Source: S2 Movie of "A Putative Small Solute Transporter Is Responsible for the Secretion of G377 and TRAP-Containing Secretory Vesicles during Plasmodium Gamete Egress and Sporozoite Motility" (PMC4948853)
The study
The authors delete or tag the gene for PAT, a putative small solute transporter, in the rodent malaria parasite Plasmodium berghei, and test what it does in gametocytes (the sexual blood forms taken up by mosquitoes) and in sporozoites.

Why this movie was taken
It shows male gametocytes of the knockout line (Δpat, no PAT) in blood from an infected mouse; S1 Movie is the wildtype counterpart. Gametocytes sit inside red blood cells. Gamete formation was induced by a drop in temperature to 19°C for at least 10 min. In wildtype, an activated male forms eight motile, flagellum-like microgametes (exflagellation). Single panel, transmitted light, probably DIC; no fluorescent marker is visible. The frames carry no label, clock or scale bar, and frame interval and pixel size are not stated. The file has 1000 frames. Identification rests on the caption and file order.

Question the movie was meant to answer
After activation, what do male parasites lacking PAT do, do they move, and what happens to the host red blood cell?

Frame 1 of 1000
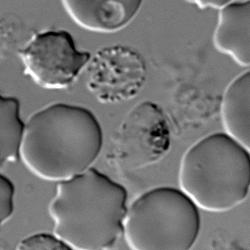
This is mouse blood carrying *Plasmodium berghei*. A male gametocyte lies inside a parasitophorous vacuole within a red cell, so two membranes separate it from the plasma. In wildtype, cooling together with other cues such as xanthurenic acid or a pH rise triggers three rapid genome replications and the assembly of eight axonemes in about 10–15 minutes. Meanwhile, secreted vesicles help break first the vacuole membrane and then the red cell membrane, so the beating microgametes swim free. Deleting PAT tests whether this transporter is needed for axoneme building and beating, for escape, or for both.

The central cell is probably the activated male. Its haemozoin, the crystalline waste of haemoglobin digestion, is gathered at one side, and a thin, pale contour still bounds much of the cell. A faint strand already runs from its lower end to the contact between two red cells; it could be a microgamete or a thread of membrane, but one frame cannot show whether it beats. The short, straight rod beside the pigment is much shorter than a microgamete and may not belong to the parasite. The cell's pale part is no darker than plasma, unlike the haemoglobin-filled cells, which suggests little haemoglobin remains; whether through digestion or leakage is unclear. The neighbouring rounded cell with scattered pigment is probably another gametocyte, its sex uncertain. Another red cell holds a younger, ring-like parasite, and several are crenated, probably from preparation stress.

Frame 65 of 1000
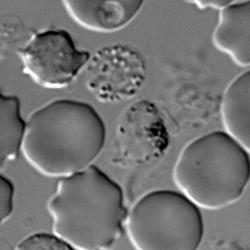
The male is mechanically active: something inside it repeatedly distorts the cell, most likely axonemes that were assembled despite the loss of PAT and are now beating. Its outline passes from round to tapered and back within one or two distinct frames, so the motion is faster than the recording follows smoothly. Haemozoin grains at the periphery change place, while the main cluster stays on the same side. Brownian jiggling could move single grains but would not reshape the whole cell.

The strand at the male's lower end swings just as fast. It lies along the crenated cell, then arches toward the lower red cell, whose near edge flattens, then straightens as the parasite's lower end tapers into it. Its far end keeps returning to the contact between the two red cells. It could be a microgamete, either free or still sheathed in host membrane, or a membrane tether thrown about by the beating. No separate gamete swims away, and the pale contour persists, so motility is better supported than escape.

The short rod beside the pigment tilts a little when the male's edge presses on it but stays straight, so it is probably not a working axoneme. The neighbouring granular cell stays round while its grains rearrange, so its contents are mobile but show no comparable deformation.

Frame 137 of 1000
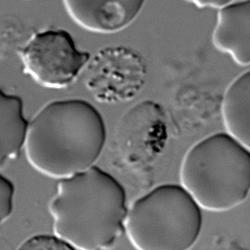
The male keeps beating without making progress toward release. Its lower end broadens and narrows again and again, and loose haemozoin grains are carried around the cell while the main cluster jostles but keeps to its side, as expected if axonemes stir the cytoplasm from inside a boundary that has not opened.

The strand below it repeats a few postures in quick succession: laid along the crenated cell, arched against the lower red cell, or pulled straight from a tapered lower end. Its far end is usually near the contact between the two red cells. It therefore seems held at both ends, which favours a tethered structure over a free swimmer: either a microgamete stuck to or wrapped in host membrane, or a membrane tether. Its two edges alone do not prove a membrane sleeve, since this kind of contrast gives any thin thread a bright and a dark side, but at times it is broader than a thread should be, although blur from fast beating could widen it too.

Force does reach the lower red cell, whose near edge flattens whenever the strand arches against it and then recovers. The neighbour on the pigment side also shifts, but slowly and without touching the male, so beating is not clearly the cause. Still, no gamete detaches and the pale contour persists, consistent with motility without egress.

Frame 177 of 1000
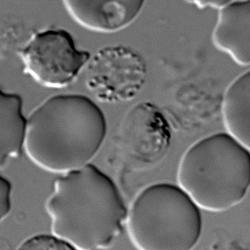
The male's beating now shows more of its architecture: a rounded parasite body seems to turn and deform inside a larger, slack envelope. Fine curved lines appear along the inner edge of its lower half, ending as nested arcs; these are probably axonemes or microgametes coiled and beating within the cell. Their movement also drags the haemozoin cluster, which alternates between a compact clump and an arc pressed along the periphery while keeping to its side.

When the strand swings toward the crenated cell, the pale contour below the parasite flares continuously into it, forming a funnel that runs to the contact between two red cells. This favours drawn-out, probably host red-cell, membrane over a free gamete. The space inside matches the plasma in contrast, so the envelope may have lost haemoglobin and be leaky without having opened. The strand swings away and back again, the lower red cell rounds up once it moves off, and no gamete is released.

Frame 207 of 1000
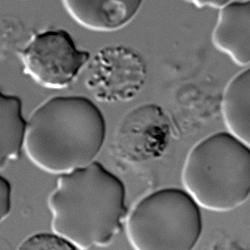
The male's beating continues to stir its contents without freeing a gamete. The haemozoin cluster, pressed against the periphery at first, loosens into a clump that reaches further into the cell, and single grains sweep across to the far side. That suggests bending forces acting throughout the cytoplasm, not at one fixed point.

The strand below flips among the same postures within one or two distinct frames. It pulls taut, with the cell's lower end drawn into a taper on the pigment side; it lies along the crenated cell; or it arches against the lower red cell and flattens its near edge. These alternate many times, so they are phases of one fast stroke and not successive stages. Where it can be followed, its far end stays at the contact. Tension on a passive tether could explain the straight phase, but the repeated sharp arch fits better with an axoneme bending inside or against the membrane, so I now favour a trapped microgamete within the drawn-out membrane, though slack membrane being tossed about remains possible.

The short rod beside the pigment stays straight, so it is probably not beating.

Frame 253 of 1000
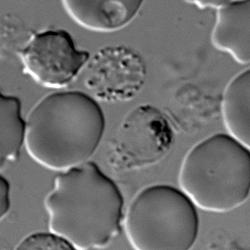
The male is still beating, and its strand delivers clear, repeated mechanical pushes. Several times it crosses the gap as a thick, nearly straight band and dents the lower cell's near edge, which rounds up again as soon as the strand swings away along the crenated cell or arches to the other side. A local, recurring push like this fits an actively bending microgamete, probably still sheathed in membrane, better than slack membrane.

By the end, the body has rounded and a bright line lies along its lower margin. The same line appears each time the body is compact, so it is probably the parasite's own lower boundary or the envelope over it, not a folded-back strand. The strand lies low along the crenated cell and still runs to the red-cell contact, so its far end may remain held there.

Haemozoin packs into a cap on one side, while loose grains gather in a lobe at the opposite lower end, so internal forces still redistribute the contents. No free gamete swims away: motility without PAT continues, without visible release.

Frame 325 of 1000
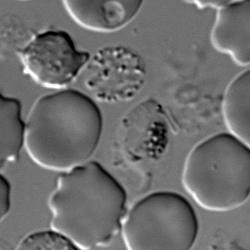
The axonemes keep the strand below the male cycling through its stroke. It lies straight along the crenated cell, tapers from the parasite's pigment side, crosses to dent the lower red cell, or curves into a hook or loop. The hook is not new, since the strand has arched this way throughout, so it marks a phase of the beat and not a flagellum gradually emerging. When the strand hooks, its outer part can be followed back along the lower red cell's margin toward the contact, so its far end may stay held even then; at other times that part is lost.

A smooth, steep curve still favours an axoneme in or against the strand. In the sharpest frames, however, the strand is a straight band about a tenth of a red cell's diameter across and roughly half a diameter long. A microgamete in the wildtype movie is thinner and much longer. One or more axonemes inside a membrane sleeve would fit, as would a tether of membrane alone.

Inside, fine concentric arcs briefly reappear, consistent with further axonemes coiled in the body. The haemozoin spreads and repacks but stays on its usual side. A dark grain at the loop's bend may be pigment carried into the extension, which would imply it holds some parasite cytoplasm. The pale contour persists and nothing detaches, so beating without PAT still produces no visible release.

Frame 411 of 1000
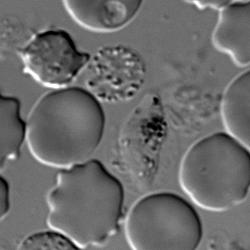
The male's beating now reshapes the whole parasite: its body stretches from an oval into a spindle, with haemozoin grains drawn into the lower taper and a single grain carried to the opposite tip, which reaches toward the granular neighbour. Axonemes lying lengthwise and straightening together could push both ends out this way. Fine, nearly parallel lines cross its lower half shortly before, fitting a bundle of axonemes still inside. The body has lengthened but not divided, so I see no gamete budding off.

Before this, the strand repeatedly swings between the crenated cell, the usual red-cell contact and the lower red cell, whose near edge it dents more than once. Its regular return to the contact supports an adhesion there, at least intermittently. It is not visible once the body elongates; it may have been drawn into the taper, as continuous membrane would allow, or gone out of focus, so a trapped microgamete and a membrane tether both remain possible.

The short rod tilts as the male's edge changes beside it but stays behind when that edge moves away, so it probably lies outside the parasite. No free gamete appears: motility continues without visible release.

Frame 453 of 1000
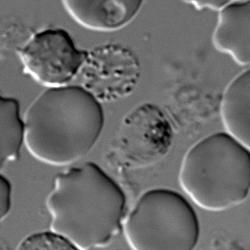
The male's stretching proves reversible, and while stretched it also bends: the axonemes hold the parasite out as a spindle, fold it into a V with one arm against the granular neighbour, straighten it again, and then let it round up. During the folding the neighbour shifts slightly away and does not return, so the arm probably pushes it, although a red cell below is also crowding it. Haemozoin is drawn in single file into the narrow upper arm, and the lower end is first blunt, then pointed. This fits stiff axonemes, perhaps several bundled together, bending and straightening lengthwise against a membrane that yields without opening. Rounding up probably reflects the axonemes coiling back, helped by membrane tension; fine arcs reappear in the lower half as the body becomes compact.

The strand re-emerges from the pointed lower end as a kinked bar pressing on top of the lower red cell. It then slides along that cell, denting it, back to the old red-cell contact, where it looks wavy with dark spots that may be haemozoin. This reciprocal behaviour supports continuous membrane shared by taper and strand. It also shows that the strand can reach the contact again after leaving it, so any adhesion there is not permanent.

No division follows and no gamete detaches, so without PAT, force generation continues without visible egress.

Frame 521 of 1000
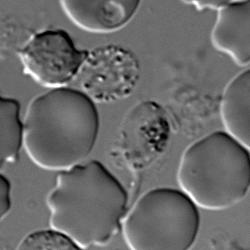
The axonemes keep driving the male at much the same vigour and still free no gamete. Their bending reorganises the haemozoin: a dense cap on the usual side sends streaks inward, then thins to a row along the periphery while other grains cross toward the far side, and finally regathers. The streaks could be grains aligned along axonemes or smeared by fast motion.

The extension appears as a narrow band, a faint veil with dark grains, a thick band that dents the lower red cell, a pale, sac-like patch, and again a two-edged band reaching the same contact. The faint, broad forms probably owe much to motion, because they have abrupt breaks and adjoin frames in which the band is narrow and sharp. The changing width is therefore only weak support for slack membrane, while the grains within it suggest that it has an interior, perhaps with a microgamete inside. Its root shifts along the parasite's lower margin, as expected if the body turns within its envelope.

A small granular patch beside that margin hardly moves, so it probably lies outside the stirred cytoplasm.

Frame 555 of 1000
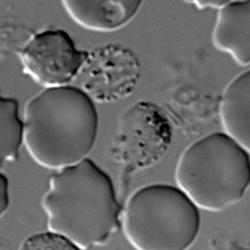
The axonemes keep the male stirring without releasing a gamete, and the extension now looks like both earlier candidates at once: a bending filament inside a membrane sleeve. It starts nearly straight, then widens at its root into a funnel holding a few dark grains. If these are haemozoin, parasite cytoplasm, or pigment lost from it, can enter the extension. It then bows sharply away from the crenated cell, continuous with a line along the parasite's lower margin, and straightens again. A slack tether could be thrown sideways, and moving the root of a pliable sleeve would also bend it, so an axoneme inside is plausible but not required.

The far end returns to the red-cell contact throughout, even during the bow, so adhesion there regains support. Late on, the crenated cell's near edge becomes concave and backs away from the gap while the extension lies beside it. Pressure from the extension could do this, or the cell may be shifting on its own.

Inside, the haemozoin flattens along the periphery, then sheds grains across the lower half. The host envelope remains faintly visible around the male, and no free gamete appears.

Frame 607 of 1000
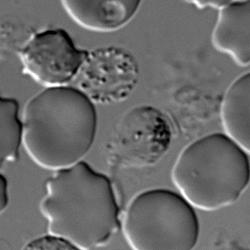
The axonemes rock the whole parasite inside its envelope, swinging the extension's root without freeing a gamete. When the body stretches obliquely, the root sits under its lower tip; when the body becomes compact, the root moves to the side facing the crenated cell. The two postures exchange again and again, often between adjacent distinct frames, so this is a rapid, repeated stroke whose rate the recording cannot resolve.

The far end stays near the red-cell contact while the extension kinks, broadens, arches toward the lower red cell and lies along the crenated cell. A pliable membrane sleeve moved at its root explains this well; a trapped microgamete remains possible. The crenated cell now sits further back, having moved away from the gap by roughly a tenth of its diameter, and a small round knob is exposed where it met the lower red cell. The extension still runs to that knob, so the attachment, if there is one, has survived the shift.

Fine arcs, probably axonemes, return in the lower half as the body rounds. The small granular patch stays behind when the body draws away from it, supporting a position outside the parasite, perhaps within the envelope near the root. Without PAT, beating persists without visible egress.

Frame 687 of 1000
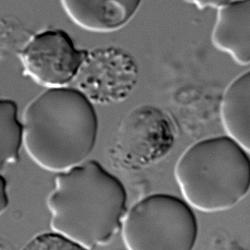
The axonemes keep beating inside the male, and the extension now often moves too fast to be caught whole. It fades to a veil with abrupt breaks, probably because it moves while each image is read out. When the body tilts, a straight, pale edge runs from its pigment side toward the red-cell contact, with a band near the contact. That looks like one side of a taut membrane funnel, supporting a drawn-out host envelope. Later the extension is bent against the lower red cell again, so a microgamete inside remains possible.

The crenated cell returns toward the gap late on, undoing its earlier retreat, while the contact stays nearly in place. The other red cells do not make the same move, so drift of the whole field does not explain it. The tether may be tugging the cell, or a crowded neighbour may simply have rolled back.

Haemozoin gathers toward the upper end, then trails along the lower margin to the small granular patch. That makes the patch's position outside the parasite less certain. The pale outer contour persists and no gamete is freed.

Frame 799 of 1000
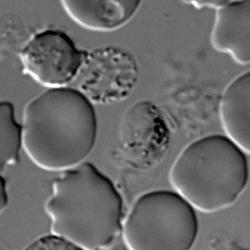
The axonemes are still driving the male: haemozoin grains smear into curved streaks along the periphery in one frame and appear as sharp, separate grains in the next. Fast and slow phases of each stroke explain this; overall activity stays level, so I see neither bursts nor a failing beat. The body goes from round to taller and narrower and back, and a few grains cross to the far side while the main mass stays on its usual side.

The extension keeps cycling between a blurred veil, a band arched toward the lower red cell, a narrow, straight band and a band lying along the crenated cell. Its far end keeps returning to the red-cell contact, which supports an adhered membrane tether, probably of host origin, thrown about by the parasite. In many frames a small dark grain sits within the band, moving with it as it swings. If this is haemozoin, the extension has an interior that connects, or once connected, with the parasite, so it is unlikely to be a bare microgamete. A trapped microgamete within it remains possible, but none swims free.

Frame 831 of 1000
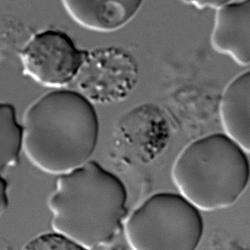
The axonemes keep bending the male without freeing a gamete, and the parasite passes repeatedly from rounded to a pointed lower end and back to compact. A thin, dark arc follows the lower margin each time the body is rounded, probably an axoneme or bundle pressed against the membrane. The haemozoin starts as a tight cap, then loosens into separate grains, with a short row on the far side, so internal stirring has not visibly stopped.

The extension's root moves between the crenated-cell side and the space beneath the pointed tip. The sleeve lies along the crenated cell, runs straight to the usual contact, or bends against the lower cell, whose near edge flattens. This again suits a pliable, adhered membrane sleeve, with or without a microgamete.

Neighbouring red cells shift by small and differing amounts, while the spiky cell and the ring-infected cell stay still, so there is no common drift; local pushes and crowding are likelier. A small ring beside the granular patch may be a vesicle near the extension's root. In other work, vesicles of broken vacuole membrane leave through a single pore in the red cell together with one flagellum (PMC5824807), but nothing here labels such vesicles.

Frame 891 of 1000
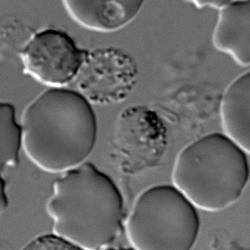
The axonemes keep bending the male and still free no gamete, but they now draw its lower membrane out into a broad cone. The parasite first leans obliquely, with haemozoin grains filling its lower end. The pigment then withdraws upward, and in several frames two converging edges run from the parasite's sides to a point at the lower red cell's near margin, often with one dark grain at the tip. The cone may be the extension's root, widened as the body above it swings to the pigment side; an axoneme end poking the membrane outward is the alternative. The cone gives way within a frame or two to a narrow strand reaching the usual red-cell contact, so the membrane yields and recoils without visibly opening.

Haemozoin ends as a dense cap, with a separate row at the upper margin, so stirring continues.

The short rod beside the pigment tilts back and forth as the male's edge moves. Because it remains straight, it is probably being nudged passively from outside the parasite.

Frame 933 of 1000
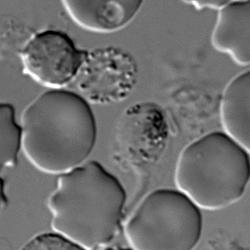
The axonemes keep swinging the parasite within its envelope, and the cone and the strand look like two shapes of one membrane sleeve. The parasite's lower end draws into a cone, then the body rounds and leans, and the sleeve runs as a broad band from the crenated-cell side to the usual red-cell contact. The cone then re-forms, and its tip bends sharply along the lower red cell to that same contact. The cone is therefore probably the sleeve's widened root, moved by the body above it, though a microgamete could still lie inside.

Haemozoin spreads into the lower half and partly regathers, so stirring persists. The lower red cell's near edge flattens under the sleeve, which ends as a curved, two-edged band. The short rod swings steeply beside the male but stays straight, again suggesting passive displacement. No gamete is freed.

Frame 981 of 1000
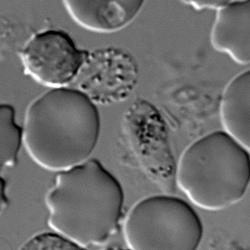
The axonemes now push parasite contents down into the extension, and the whole body then begins to beat as one, still without freeing a gamete. The body first leans and rounds up with haemozoin packed on its usual side, while the sleeve runs to the usual red-cell contact. Grains gather at the sleeve's root, and then a chain of grains fills a finger reaching toward the lower red cell. This shows that pigment, and probably cytoplasm, can enter the extension, so it is probably more than host membrane.

The finger disappears as the body lengthens. For several successive frames the parasite switches between a smooth, tapered shape and one bent into two lobes with a waist between them. Each bent shape presses the red cell on the pigment side, whose near edge moves back by about a twentieth of its diameter and then recovers. Several axonemes bending together could fold the body in this regular way. No strand now reaches the old contact, so that adhesion has let go, or the strand has been drawn into the body. The lower red cell has rounded up, as expected once a load is removed.

The granular patch and a faint outline around it stay beside the moving body, consistent with a parasite still enclosed: motile without visible egress.

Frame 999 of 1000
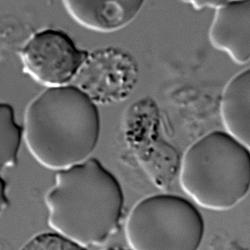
The axonemes are still bending the male as the movie ends, alternately folding it into two lobes and straightening it, without freeing a gamete. The body passes from spindle to rounded cone to a bent shape and back between adjacent frames; in some it has a short spike beside a rounded lobe or points sideways, and in the last it has a waist between a haemozoin-packed upper lobe and a paler lower one. Grains lie on both sides of the waist, the outline is continuous, and the waist comes and goes, so this is a bend made by axonemes and not division. A body squeezing through one fixed opening should keep its waist, so that reading is less likely. The red cell on the pigment side is pushed back as the body leans on it.

No strand reaches the old red-cell contact throughout, which makes retraction of the extension into the body likelier than a brief loss of focus.

Without PAT, then, this male beats vigorously but shows no visible egress. In other work, PAT lies in the membrane of the egress vesicles (osmiophilic bodies) and helps release their contents, and gametes without it stay inside the vacuole membrane (PMC7349110). Trapped beating fits that, though the movie cannot test secretion or show which host membranes remain intact.

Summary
An activated male *Plasmodium* gametocyte must build axonemes, whose beating powers the gametes, and breach the vacuole and red-cell membranes. This male, lacking PAT, shows strong axoneme-like activity without visible release. No clock is given, so times are frame numbers and no beat rate can be stated; shape changes so much between adjacent distinct frames that the beat is undersampled.

From the first frames, internal forces deform the parasite and stir its haemozoin. Fine arcs around frame 177 probably mark coiled axonemes. From frame 1 to about 961, with a break at about 403–435, an extension repeatedly reaches a contact between two red cells, swings among the same few postures and dents the lower cell. It often carries a dark grain (frames 733–801), suggesting a sleeve with an interior, possibly containing one or more axonemes. The body stretches into a spindle at about frames 399–435, folds into a V against its granular neighbour (419–423) and recoils, so its boundary yields and recovers.

Near frame 965, pigment fills the extension, which then disappears into the body. From frame 967 to the end the parasite alternates between a tapered and a two-lobed shape, pushing a neighbouring red cell. I infer axonemes from movement and faint lines, since nothing is labelled.

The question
Partly answered. Lacking PAT, this male moves: its body, pigment and extension change shape throughout. No microgamete is seen swimming free, and no completed exflagellation is visible. In the wildtype counterpart, imaged the same way, several long, thin microgametes lash freely around the parasite from its first frame, so free gametes should have been visible here. The mutant's extension is shorter and, relative to red cells, about 1.4 times as thick as a wildtype microgamete. Motility therefore appears separable from egress. This agrees with other work: gametes without PAT stay inside the vacuole membrane (PMC7349110), and males lacking another egress protein, MTRAP, beat inside the red cell as a thick bundle of flagella (PMC5104695).

The host red cell's fate is less clear. A boundary persists around the male and is pulled out, dented and folded without visibly opening. Yet the male's pale part is no darker than plasma, as in the already exflagellated wildtype male, whereas infected cells that have not lysed there stay dark. That fits a leaky membrane that has not opened, although the parasite may simply fill its host. The movie cannot resolve the vacuole membrane, count axonemes or explain the failure. One male also cannot establish frequency.

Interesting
1. The sleeve swings, carries pigment and is finally drawn in (frames 733–801, 965). In other work, one flagellum first emerges through a single red-cell pore together with vacuole-membrane vesicles (PMC5824807). The sleeve, with a granular patch at its root, could be such an exit arrested, or host membrane pushed out by trapped axonemes. Moderately sure of a sleeve; unsure of its origin. Label tubulin, red-cell membrane and vacuole membrane together, then test whether mild detergent or a pore-forming toxin frees gametes.

2. The envelope appears poor in haemoglobin yet still confining (frames 1, 177). Permeabilisation and opening could be separate steps, with PAT needed mainly for the latter. Low confidence, because digestion could also remove haemoglobin. Load host cells with fluorescent dextrans before activation and follow leakage in wildtype and knockout.

3. The neighbouring granular cell rearranges its pigment but stays round (frames 1–999), with no obvious haemoglobin-filled rim. It may be a female gametocyte; whether activated, arrested or already out is unknown. Low confidence. Use sex-specific reporters and red-cell surface staining to compare female egress; tracking grains before and after ATP depletion would separate active transport from Brownian motion.

